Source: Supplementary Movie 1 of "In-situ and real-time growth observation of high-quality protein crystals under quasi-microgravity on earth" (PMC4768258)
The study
The authors built a system for protein crystallization inside a superconducting magnet, whose upward magnetic force offsets gravity on a water-based drop (quasi-microgravity). A remote-controlled periscope photographs the drops in place. They test it on two purified proteins and compare it with an ordinary incubator without the magnet.

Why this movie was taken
It is the time-lapse record for one test protein, monomeric Kusabira-Orange (mKO), a GFP-like fluorescent protein from the coral Fungia concinna, made in E. coli. No cells are filmed. The drop was 1 µl protein (10 mg/ml) plus 1 µl precipitant (CHES-NaOH pH 9.7, 40–50% PEG-600), in a sitting-drop vapour-diffusion well at 20 °C. These are colour photographs taken through the inner side wall of the plate; orange is the protein's own colour, with no added marker. Single view, one picture every 10 min; the printed clock is probably time since setup. The file opens with a graphic that is not data. No scale bar is visible in the frames supplied.

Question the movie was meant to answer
What happens to the protein and the drop over time in the magnet, when, where, and with any preferred orientation?

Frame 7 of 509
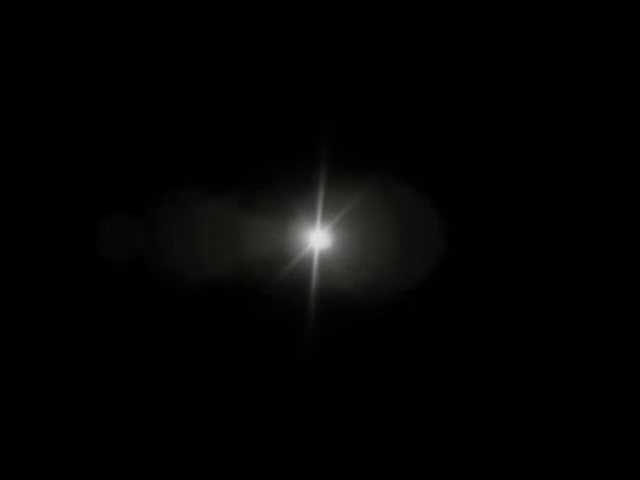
The system is a drop of purified mKO, a compact β-barrel protein whose internal chromophore forms from its own amino acids, so the drop's natural colour can show where the protein is. Mixing equal volumes starts mKO near 5 mg/ml and halves the precipitant. If the reservoir holds undiluted precipitant, as is usual, water vapour leaves the drop, concentrating protein and PEG-600 together. PEG crowds the molecules and competes for water; past solubility, mKO may stay supersaturated, separate into a dense liquid, form disordered aggregate, or nucleate crystals.

Under normal gravity, crystals sink and the protein-depleted solution around them rises, stirring the drop. The magnet pulls upward on diamagnetic water, nearly cancelling its weight, which should weaken both effects, although protein and PEG need not balance exactly as water does. The field may also turn crystals, because regularly packed peptide groups add up their small magnetic anisotropies, whereas thermal motion overwhelms the torque on one molecule. The experiment probes when and where mKO leaves solution, and whether any solid floats, settles or aligns.

The protein's state is still unknown: this frame is the opening graphic, with no drop, well or clock, so its bright point is not a crystal and it sets no starting time.

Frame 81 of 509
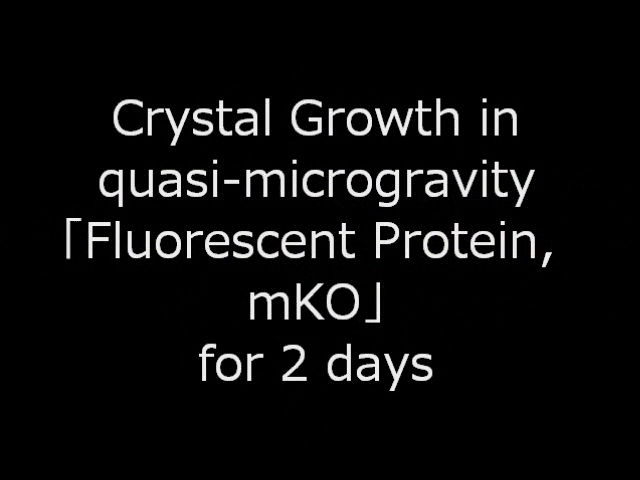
The drop is still out of view, so nothing can yet be said about whether mKO is dissolved, aggregated or crystalline. This stretch holds only the title card, which names crystal growth over two days. That is the authors' description of the outcome, and the frames have yet to show when, where or how crystals appear.

The stated span does set a useful scale. At one picture every 10 min, two days is about 290 pictures. Water loss from PEG drops is often slow in other work, taking days or longer, so this drop may still be concentrating while crystals form. If so, mKO would probably pass gradually from undersaturated to supersaturated, and nucleation would wait until the barrier to forming a stable ordered cluster became low enough. Growth would then draw mKO from the surrounding solution, so paling of the drop beside deepening solid colour would be the sign to look for.

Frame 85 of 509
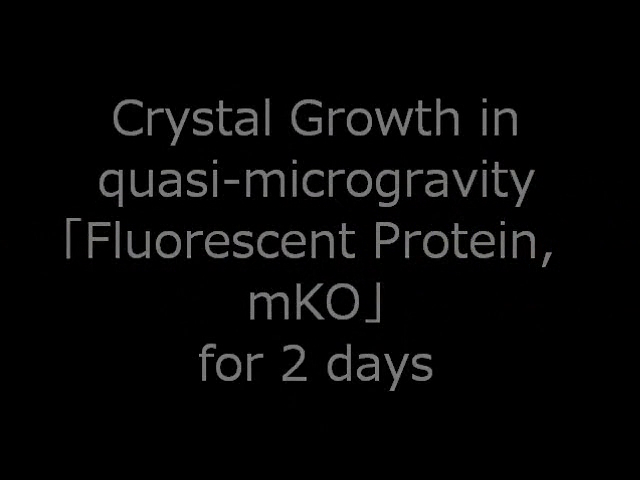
The mKO drop has still not been shown, so the protein's state is unchanged as far as the evidence goes: it could be dissolved, supersaturated or already solid. Only the title card fades here, which is editing and not a loss of protein colour, and these frames should not be counted as 10-minute steps of incubation.

When the drop appears, its first view will matter most. If mKO is still fully dissolved, the drop should be clear and evenly coloured, because molecules this small stay spread by thermal motion and do not settle, with or without the magnet. Cloudiness or coloured grains at the outset would instead suggest that mixing with PEG-600 alone had pushed mKO past its solubility, before much water could leave. The printed clock will be needed to tell how long the drop had already been equilibrating.

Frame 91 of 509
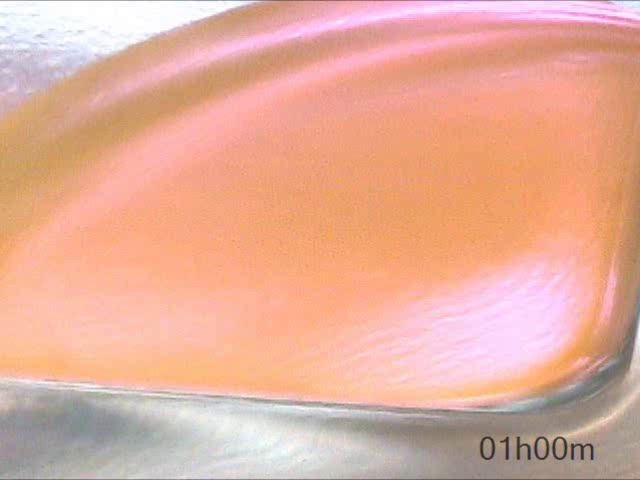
At 1 h on the printed clock, mKO seems to be still dissolved, or at least not yet gathered into any solid large enough to see. Its own colour runs continuously through the drop, down to the well floor and up to the curved edge, with no grains, facets or cloudy patches. The initial jump in PEG-600 on mixing therefore did not cause obvious precipitation. The pale, streaked patch near the floor is probably light reflected or refracted at the plate wall, so it should not be read as protein depletion.

Water is probably leaving only slowly, so mKO may be undersaturated or already supersaturated but waiting for a stable nucleus; clear solution looks the same in both cases, and clusters too small to see cannot be excluded. In solution this viscous, mKO probably diffuses only a few tenths of a millimetre per hour, so the even colour probably owes much to mixing at setup. This view is the baseline for judging later paling.

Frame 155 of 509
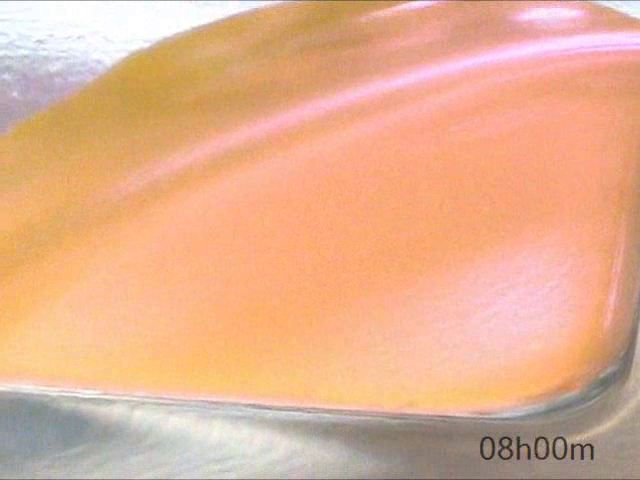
MKO is just beginning to leave solution while the drop changes shape. By about 7 h 30 min a small, deeply coloured grain sits on the plastic at the well corner, and a fainter speck joins it on the flat floor by 8 h. Supersaturation therefore seems to have crossed the nucleation barrier at or beside plastic first, although grains that settled while too small to see would look the same. The rest of the drop stays clear, with no facets or cloudiness.

The likely driver is water leaving toward the reservoir, which concentrates protein and PEG-600 together. Between 1 h and 8 h the curved bands that the drop surface makes by bending and reflecting light move steadily toward the floor, much farther than the small drift of the floor itself. The outer edge also retreats on one side and becomes uneven, as if parts of it are pinned to the wall. Slow spreading along the plastic could contribute, so the shape change alone does not measure water loss. The deeper colour near the outer edge could reflect concentration, but a longer light path would look the same.

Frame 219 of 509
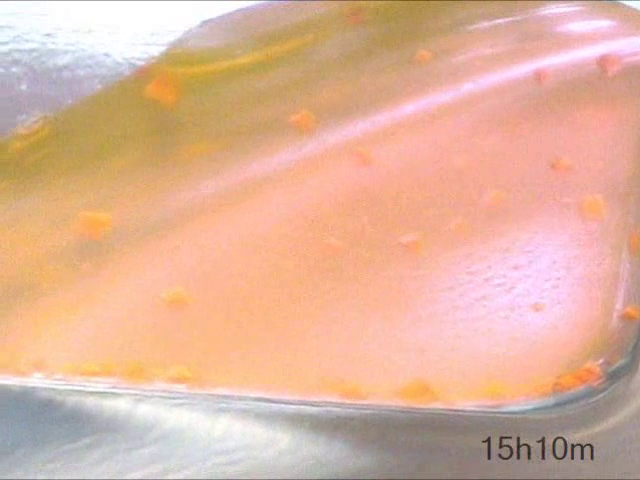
MKO is passing steadily from supersaturated solution into visible solid, and the blocky, angular outlines of the larger grains suggest crystals rather than amorphous aggregate. The first floor and corner grains enlarge, a grain near the drop's outer edge is clear by 9 h, and new ones keep appearing through 15 h 10 min. Nucleation is therefore staggered, probably because continuing water loss sustains supersaturation even as growth consumes protein. The surrounding solution pales as the grains gain colour, which fits mKO moving into the solid, though lighting may contribute.

Most grains above the floor grow in place for hours instead of sinking. Quasi-microgravity could explain this, but so could attachment to the wall. Two grains just beneath the light band, under the drop surface, behave differently: from about 12 h 20 min the first slides along the band toward the well wall as it grows, by about two of its own widths, and a second follows from about 14 h 20 min. They move sideways and slightly upward, so they are not simply settling; a shifting air surface, a gentle flow or changing refraction could carry their images. No common orientation is clear yet.

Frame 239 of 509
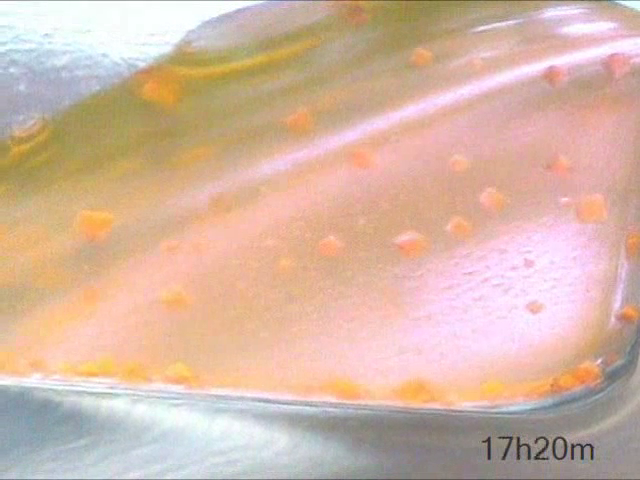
MKO is leaving solution quickly, through growth and continued nucleation, and some solid is now travelling through the drop. Several faint mid-drop grains become solidly coloured with straight edges and corners, which strengthens the case for crystals. Large, older crystals keep pace, with outlines that widen by roughly a third in area in two hours. At least one new grain emerges at about 16 h and is conspicuous within an hour, so supersaturation still exceeds what nucleation needs. The solution pales more than the plastic below it, consistent with mKO moving into solid.

At about 16 h 20 min a blurred grain or cluster leaves the upper mid-drop and crosses obliquely toward the outer rim and floor, covering about nine widths of the large blocky crystal in 40 min before braking abruptly. A second follows from about 16 h 50 min, slowing as it nears the rim side. Both slide down the slope of the drop's curved surface. They were probably loose crystals sinking along that surface with a little residual weight, or carried by slow flow; refraction could distort their paths.

Most crystals above the floor hold their places meanwhile, which makes wall attachment likelier for them.

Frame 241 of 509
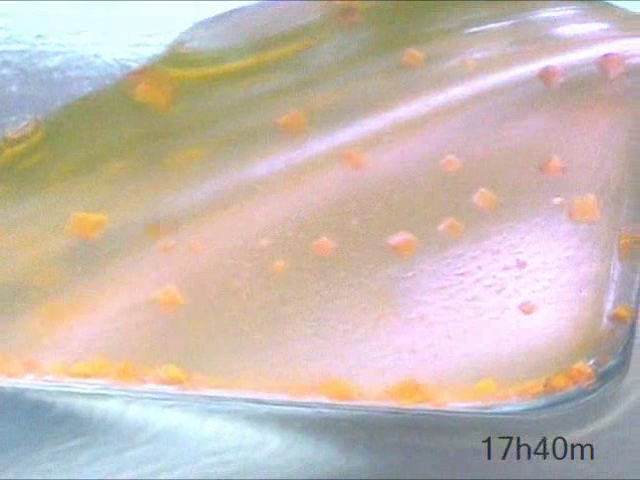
Two loose pieces of mKO solid keep moving while the other crystals hold their arrangement. Between 17 h 20 min and 17 h 40 min the second blurred grain slides another one to one and a half widths of the large blocky crystal toward the outer rim, dropping slightly, and slows markedly in the later half. The first, now close to the rim side, creeps on toward the floor. Their shared direction and slowing suggest one cause for both, such as residual weight along the curved drop surface or a weak flow, with more drag where the drop thins.

The remaining crystals shift only with the well corner and floor, which is drift of the view. None of these visibly sinks, turns or merges. A free protein crystal tens of micrometres wide, if that is their size, would probably fall many of its own widths within minutes under normal gravity, even in viscous PEG, so they are nearly weightless, attached to a surface, or both. The loose pair favours attachment for the rest.

The whole picture, including plastic outside the drop, turns abruptly bluer at 17 h 30 min, so this step cannot be counted as protein depletion.

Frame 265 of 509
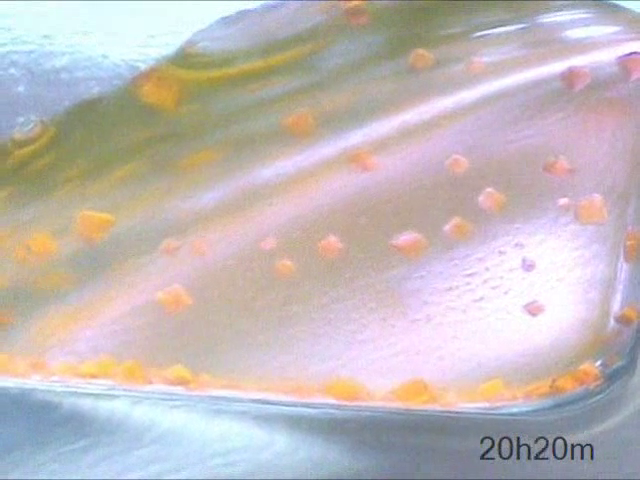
One loose mKO crystal, or a small cluster, continues toward the outer rim while most crystals stay in place. The blurred grain passes the large blocky crystal on the rim side, covering about three of that crystal's widths in 2 h 40 min, far slower than its first rush across the drop. It drops only slightly and brightens as it goes. The first mobile grain creeps toward the floor and out of sight near the edge of view by about 19 h. Residual weight along the curved surface, a gentle flow, a retreating drop surface or a sideways magnetic force could carry them; an image shifted by the changing surface cannot be excluded.

Beneath the light band, the two crystals already near the well wall also edge further toward it. Not every crystal is firmly attached, therefore, and those nearest the drop's free surface seem the most mobile.

Growth continues. The measured crystals all gain outline area, by about 12%, and the small mid-drop grains become distinct. The solution pales further, so mKO is still moving into crystals; few clearly new grains appear, which suggests that supersaturation now supports growth better than nucleation. Still no shared orientation is evident.

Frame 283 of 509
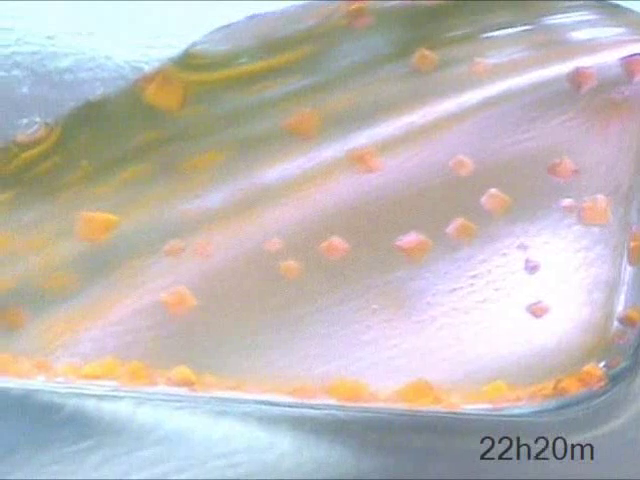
MKO keeps joining existing crystals, with little sign of new nucleation over these two hours. Most crystals, large and small, gain outline area, typically about 10%, so growth is as active as in the previous two or three hours. The dissolved mKO therefore probably remains above its solubility, enough to add molecules to existing faces but seldom enough to overcome the barrier to a new nucleus. A faint reddish patch slowly strengthens at the wall by the corner; it could be out-of-focus solid or a reflection of nearby solid.

Most crystals keep their spacing and tilt, and their small sideways shifts match the plastic, so they neither settle nor turn measurably. The mobile grain steps further toward the rim side at about 20 h 30 min and is gone by 20 h 40 min, leaving faint patches behind it. It most probably travelled out of view, since it was at the edge and still moving; dissolution is unlikely while its neighbours grow. The crystal beneath the light band that had been edging toward the wall comes to rest, so by the end the solid in view is essentially immobile.

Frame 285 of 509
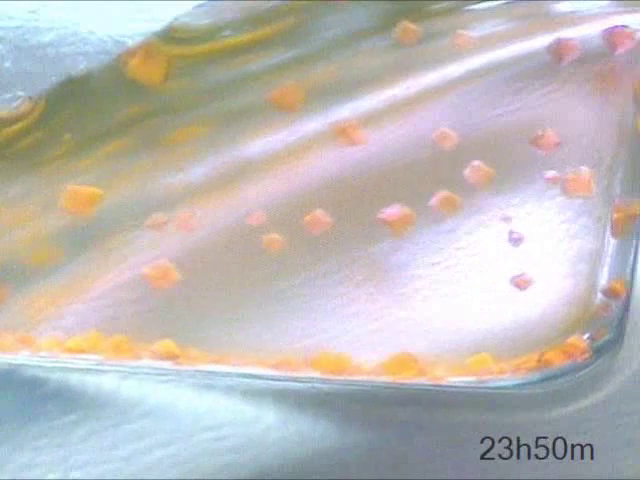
MKO growth has become hard to resolve: over 90 min on the clock, with no pictures between, the crystals gain at most about 5% in outline area, and none dissolves or clearly appears. That gain is close to the uncertainty because the view was displaced in the gap, but its direction fits the growth before it. Crystals at the outer edge, mid-drop and floor all shift together with the plastic, so the view moved rather than the crystals. That shift also brings more of the wall-side crystals into sight, which should not be counted as new nucleation.

Crystals above the floor have had 90 min to fall and have not, and their tilts are unchanged. Near-weightlessness, attachment, or both still fit, but the lack of even slow turning suggests that most are now held at a surface or in very viscous solution, or have already settled into a stable orientation.

The drop's edge and light bands also keep their shape, so water loss is probably slow now, adding little fresh supersaturation. The brighter patch near the corner is probably altered reflection, not protein depletion.

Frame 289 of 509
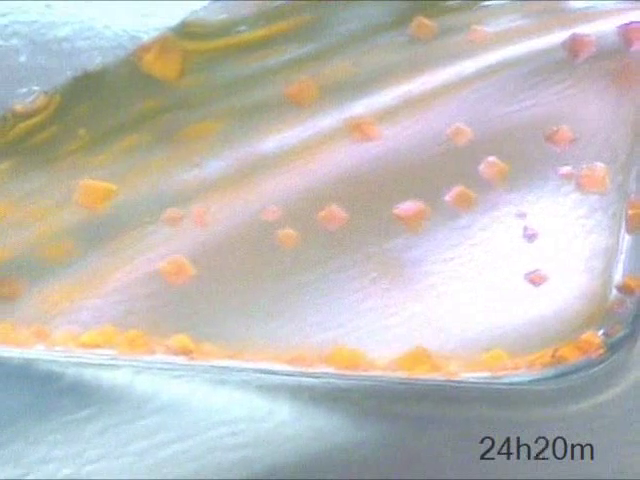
The mKO crystals remain at a near-standstill from 23 h 50 min to 24 h 20 min. Crystals at every height move by about the same small amount as the floor and corner, so the view shifted and the crystals kept their spacing and tilt. None visibly sinks, turns, appears or widens; a crystal at the drop's far side merely comes further into view.

The smallest crystals, including the tiny pair beside the corner, also persist without shrinking next to much larger neighbours. The solution is therefore probably still at or slightly above mKO's solubility. Small crystals dissolving to feed large ones is not visible here, although for crystals of this size that would be too slow to show in half an hour. Residual growth may continue below what these pictures resolve.

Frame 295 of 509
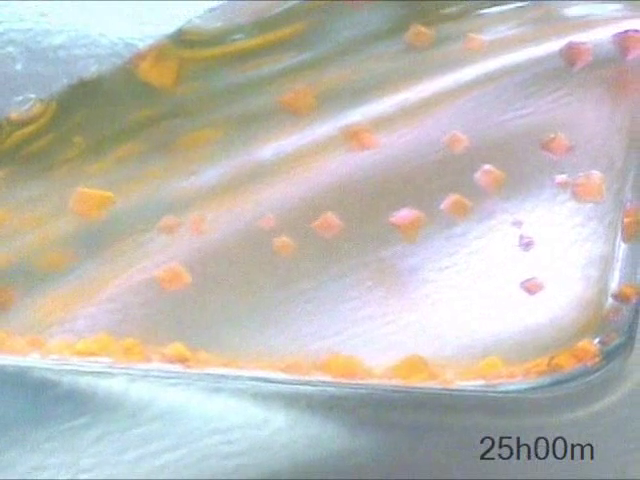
The mKO crystals stay in the same quasi-steady state through 25 h. Over these 40 min, crystals near the outer edge, in mid-drop and on the floor move down slightly with the well corner and the drop's light bands, so this is drift of the view and not settling. None clearly grows, shrinks, appears or turns, which fits protein only slightly above its solubility, with any further growth too slow to resolve.

The unchanged tilts make crystal shape worth comparing. Several mid-drop crystals show diamond outlines with one corner pointing down, while others look square or tilted. Among those wider one way than the other, most have their long axis within about 20° of the floor direction (11 of 14 measured). This could be a trace of magnetic alignment, but a sideways stretch of about one quarter by the optics would produce the same bias from randomly placed crystals. In other work, lysozyme crystals aligned in a field, whereas α-amylase crystals that nucleated on the vessel bottom stuck there and did not (PMC5133904). Attachment at random angles therefore remains possible here.

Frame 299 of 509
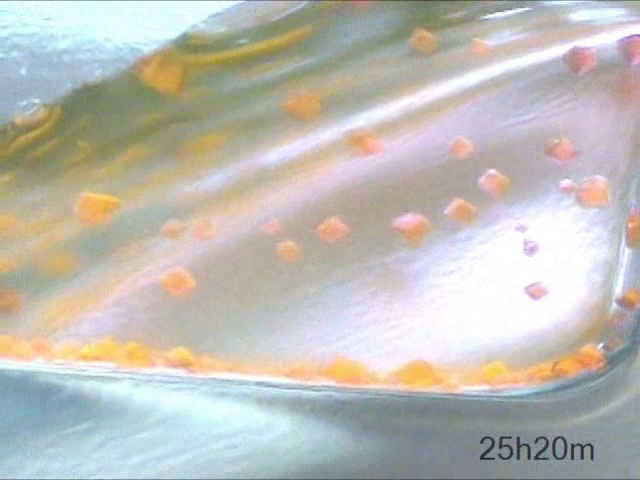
The mKO crystals show no resolvable change between 25 h and 25 h 20 min. Those near the outer edge, in mid-drop and on the floor all move by nearly the same small step as the well corner, so the view drifted again and no crystal settled, turned or clearly grew.

The small crystal close beside the larger one near the corner wall is a useful local test: the two keep their separation and neither visibly gains at the other's expense. Over a gap this short, diffusion should largely even out dissolved mKO within minutes to hours, even in PEG, so both crystals probably sit in nearly the same weakly supersaturated solution. The crowded floor crystals also persist as a layer. Their crowding probably reflects earlier nucleation on plastic or early settling, since nothing is seen arriving there now.

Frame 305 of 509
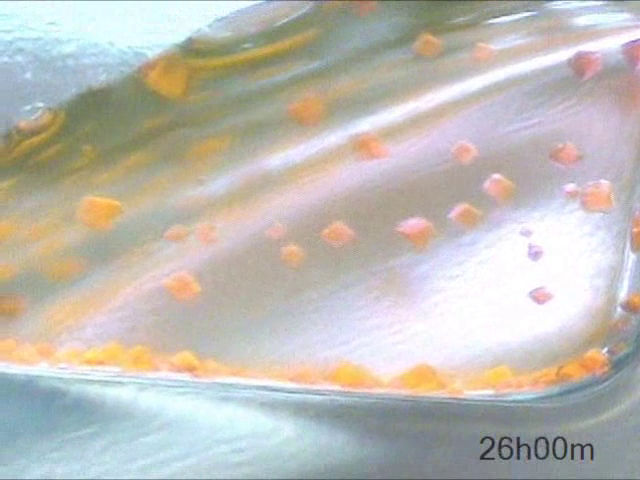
The mKO crystals stay at their near-standstill through 26 h. Crystals near the outer edge, in mid-drop and on the floor shift back and forth with the well corner, so the view moves while their spacing and tilts hold. None clearly grows, shrinks or settles in 40 min. A small dark speck beside the light band is now distinct; it could be a late, thin crystal or only a feature of the drop surface.

The crystals also keep their strong colour after hours as solid. In GFP-like proteins the barrel shields the chromophore, and unfolding usually abolishes the normal colour, so most mKO in these crystals is probably still folded at this alkaline pH. The tiny pair beside the corner looks much less strongly coloured than its neighbours. Its short light path and bright backdrop probably explain this, as fewer chromophores absorb along a thin crystal, although colour alone cannot prove that every small grain is mKO.

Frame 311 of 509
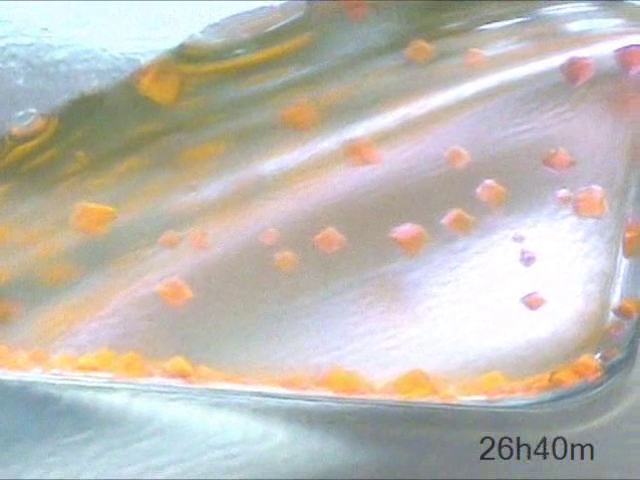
The mKO crystals remain at their near-standstill through 26 h 40 min. Those near the outer edge, in mid-drop and on the floor again move in step with the well corner, and the view jumps even between pictures carrying the same clock time, so this motion comes from the viewing setup and not from settling or flow. None clearly grows, turns, appears or disappears.

Crystal shape adds a clue to the solution's state. The diamond-shaped crystal below the tiny pair keeps its pointed corners, whereas a dissolving crystal usually rounds there first, so mKO is probably not below its solubility. Most crystals are also compact, roughly as wide as they are tall in this view. That suggests that mKO has been joining their visible faces at broadly similar rates, with no strongly favoured direction as in a needle or thin plate, although their depth is hidden.

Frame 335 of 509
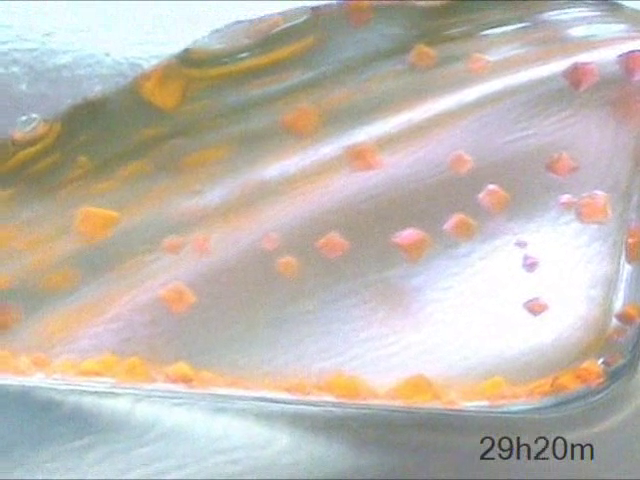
The mKO crystals are still growing, but slowly: over 2 h 40 min nearly all the measured crystals gain a little, typically about 6% in outline area. Between about 17 h 40 min and 20 h 20 min, an interval of similar length, they gained about twice as much, and one grain also travelled. Now no grain moves independently, and corners stay sharp, so mKO continues to join existing faces with no sign of dissolution. Shorter comparisons of half an hour or so are too brief to show growth this slow.

Depletion of dissolved mKO toward its solubility is the likeliest reason for the slowing, and the solution still pales relative to the plastic. However, adsorbed impurities could also retard the faces; in other crystals they pin growth and suppress it while some supersaturation remains (PMC11190243). The pictures cannot separate these.

Crystals at every height shift with the floor and corner, and the spacing above the floor layer holds. Their suspension is therefore stable, whether through near-weightlessness, surface attachment or both.

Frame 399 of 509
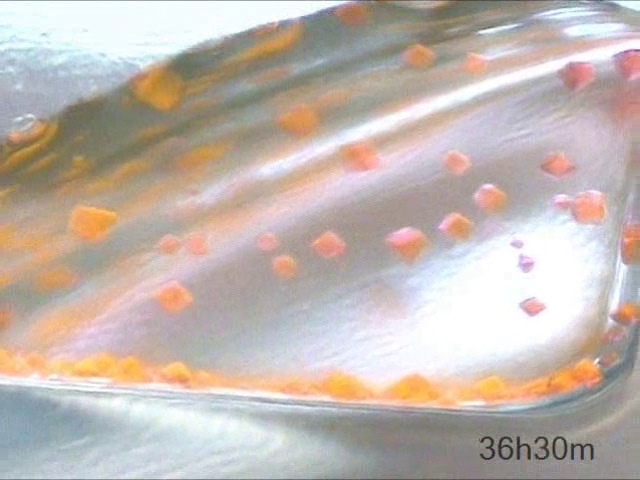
The drop is still slowly reshaping and the mKO crystals are still filling out in place, so the system is close to equilibrium but not there. Over seven hours most of the measured crystals gain outline area, by about 7%, with sharper corners, while the distances between them stay fixed, so this is growth and not a change of scale. The solution also pales a little more relative to the plastic. Existing faces are therefore probably taking up the last supersaturation, perhaps topped up by residual water loss; clearer optics may exaggerate the sharpening. No further crystal clearly appears.

The curved band beside the large blocky crystal at the outer edge shortens and shifts along the rim, a gradual change that half-hour comparisons could not show. Residual water loss or slow creep of the pinned edge could cause it.

The crystals near the rim keep their spacing from those deeper in the drop and do not follow the changing rim band. That makes attachment to a moving air surface less likely for them, leaving near-weightlessness or wall attachment as better explanations.

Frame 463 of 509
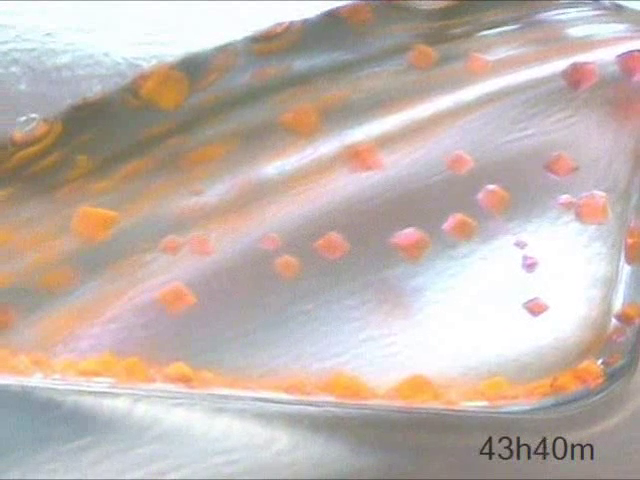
The mKO crystals stay in place for another seven hours, at or near balance with the solution. Mid-drop diamonds keep their width, tilt and corners, none settles or clearly nucleates, and the slight filling-out I suggested earlier does not measurably continue.

This longer stability makes weight cancellation alone less convincing. By rough estimate, if the crystals are tens of micrometres wide, even one percent of normal effective weight should carry a free one far through PEG solution in this time. A field gradient can hold particles at a particular level, but these crystals rest at many heights, so many are probably attached to the wall, with reduced gravity mattering more before they stuck.

The drop rim still creeps: the coloured band beside the large blocky crystal shortens and separates from it, perhaps through residual water loss. That crystal looks rounder, probably because the altered surface refracts it differently; dissolution would also blunt the mid-drop diamonds.

